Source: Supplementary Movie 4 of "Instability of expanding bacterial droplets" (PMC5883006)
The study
The authors place a magnetized nickel particle (30–40 µm radius) in a small drop of concentrated, motile Bacillus subtilis hanging from a glass slide. The particle sinks to the bottom of the drop and is spun by a rotating magnetic field. They study how the bacteria are distributed around it during spinning and after spinning stops.

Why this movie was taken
Other movies view the drop in a horizontal plane; this one gives the vertical distribution. It is a sequence of vertical cross-sections made by optical coherence tomography (OCT, infrared light scattering), with the probe scanning from below, after rotation is stopped. Strain 1085, no fluorescent marker; brighter means more scattering, which the authors read as higher bacterial concentration, but the particle also appears bright. Single grey-scale panel, no labels, clock or scale bar. Each scan takes about 1 s; the file has 45 frames but only about 4 distinct images. The rotation frequency, playback timing and whether the sequence loops are not stated.

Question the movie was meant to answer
How are the bacteria distributed in vertical cross-section around the particle after rotation stops, and does this change over time?

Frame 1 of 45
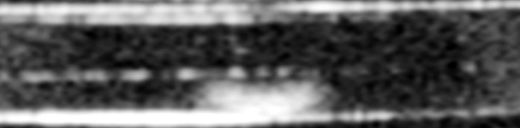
The system is a dense population of *Bacillus subtilis*, rod-shaped cells that each swim by rotating a bundle of flagella. In crowded suspensions, neighbouring rods align and drag fluid along together, normally producing swirling collective motion that keeps cells fairly evenly mixed. Swimming needs energy, and in this respiring species dense cells depend on oxygen entering from the air surface of the drop. The nickel particle, heavier than the medium, rests near that surface. Its spinning imposes a vortex that aligns swimming rods; in a related, less crowded preparation this expelled most cells from the surroundings of the particle while trapping some against it (PMC4814579). Stopping it tests whether such a pattern persists or is erased by swimming.

In this first section, the population appears strongly uneven: a broad, intensely scattering mound sits against the lower boundary, probably the particle plus cells packed around it, which scattering alone cannot separate. The low fluid on both flanks scatters less than the same layer near the ends of the section, as expected if a cell-poor zone surrounds the packed cells. The fluid above shows a similar falloff, so uneven detection may contribute, and its darkness need not mean that it is empty. The bright bands above and below are most likely the drop's boundaries, and the mid-depth row of spots could be clusters or reflections. One image cannot show swimming, or how long ago rotation stopped.

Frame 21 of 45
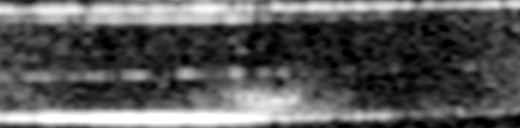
The concentrated population is dispersing now that the imposed vortex is gone. The solid nickel cannot thin out, so the loss of scattering from the mound suggests that much of it was packed *B. subtilis*. About half of its strongly scattering cross-section has gone, leaving a weaker, patchy core roughly half as wide as the original mound. The loss is similar on both sides, as expected if cells leave a packed zone surrounding a particle that stays put. A fainter skirt remains on both sides of the core, and on one side it already extends a short way past the former edge of the mound. Farther out the low fluid has hardly changed, so the released cells have not yet spread widely in this plane; some probably left it, since cells spreading radially thin out in any single section.

If these scans are only seconds apart, swimming is the likely driver: Brownian motion would carry a micrometre-scale cell about a micrometre or less in that time, whereas single cells of this strain swim at about 15–25 micrometres per second and crowded cells move in streams of up to 60 (PMC4814579). The core may be remaining cells or the particle. The mid-depth spots stayed fixed, so they are probably reflections rather than swimming clusters.

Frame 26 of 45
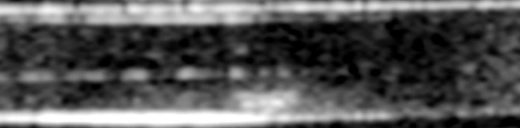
The released cells are probably spreading outward on both sides of the former mound, mainly as a low layer. This is the interval's main change: diffuse scattering between the mid-depth spots and the lower boundary rises by about half on each flank, on one side in fluid that had not changed before and on the other well beyond the earlier skirt. The rise covers a broad region and is larger than the shifts seen in similar-sized patches of the upper fluid, so it is not just speckle. The fluid higher up gains nothing, so the population has not remixed through the depth.

Swimming and the flows crowded cells generate could carry them sideways, while the lower air surface may help hold them there: this strain was found mostly in a thin layer near a drop's surface at moderate concentrations (PMC4814579), and *B. subtilis* swims toward oxygen (PMC5516866). Neither influence is measured here. The core keeps its position and its central brightness but loses roughly a fifth of its bright area, mostly from its shoulders. Packed cells are therefore probably still leaving its outside while the particle makes up much of what stays.

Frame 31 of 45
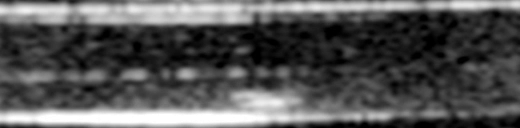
The released population now forms a more even low layer, because cells seem to have reached the more distant fluid on both sides. Scattering rises in the outer parts of both flanks, beyond where the haze had reached, and on one flank it also stands higher in the layer. These gains are modest but exceed the reshuffling of speckle in the upper fluid. Nearer the core the low layer is unchanged within that noise. The cell-poor gap beside the former mound has thus largely filled: the low layer on the flanks now scatters about as strongly as the undisturbed fluid near the ends of the section. That is what swimmers with changing headings, carried by their neighbours' flows, would probably produce as a steep concentration gradient flattens. The upper fluid remains darker than the low layer, so spread has been mainly sideways, with at most a slight rise.

The core hardly changes in size or central brightness, but its upper edge is sharper because the fluid just above it has dimmed, as if the last loosely held cells were leaving. A steady core while its surroundings keep changing fits mostly nickel, although some packed cells could remain.

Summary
*Bacillus subtilis* cells swim with rotating flagella, and crowded swimmers align and drag fluid together, which normally mixes the population. Here, shear and flow from the spinning particle probably worked with motility to gather cells. In frame 1 the population is strongly uneven: a dense, strongly scattering mound sits at the bottom of the drop, with low fluid beside it that scatters less than the same layer near the ends of the section. By frame 21 about half of the mound's strongly scattering area has gone, about equally from both sides, leaving a core roughly half as wide and a faint skirt. In frame 26 diffuse scattering rises on both flanks in the lower part of the drop while the core loses more of its shoulders. By frame 31 it has reached the outer flanks, and the low layer beyond the core's edges is close to even. The upper fluid never brightens. The lasting core is probably mostly nickel.

No clock is shown. If the distinct scans are consecutive, the sequence covers only a few seconds, with most of the mound's loss in the first interval. That is fast enough to favour active swimming and collective flow over Brownian motion, although motion itself is not resolved.

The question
The movie answers partly. Frame 1 shows scattering concentrated around the particle and against the lower surface, not spread through the depth. Frames 21, 26 and 31 show that this changes: the mound collapses first, then the low layer fills outward on both sides until it matches the section's ends. Vertical remixing is not seen. The study's horizontal views agree: a dense zone and a cell-poor ring surround the spinning particle, and both fade after it stops.

The movie does not separate cells above, beside and beneath the particle, because nickel also scatters and blocks light to whatever lies behind it. Scattering is uncalibrated, and background brightness falls slightly between scans. Only four distinct scans exist, each held for an unequal number of frames without looping, and the stop time and true intervals are unknown, so no rate can be given.

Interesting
First, the mound drains about equally on both sides, but the haze advances unevenly: by frame 21 it passes the old edge on one side only, then spreads on both. The horizontal views at 160 and 400 Hz show the dense zone breaking into irregular tongues, so a section could cut a tongue on one side and a gap on the other. Confidence is low for this movie, whose frequency is unknown and which shows one plane. Fast volumetric OCT at several frequencies, comparing motile and flagella-less strains, would test this.

Second, the spreading scattering stays low. Cells may be held by the surface, drawn to oxygen, or simply not have had time to rise. Confidence is moderate for the pattern, low for the cause. Longer recordings under varied oxygen, with aerotaxis mutants, would separate these.

Third, from frame 21 a greyer gap separates the core from the lower boundary. It deepens by frame 26, and the boundary beside it is less bright than in frame 1. Packed cells may have occupied the space beneath the particle and then escaped. Confidence is low, because frame 1 is partly saturated there and could hide the gap. Fluorescent cells imaged from below, with a cell-free control, would show what fills it.

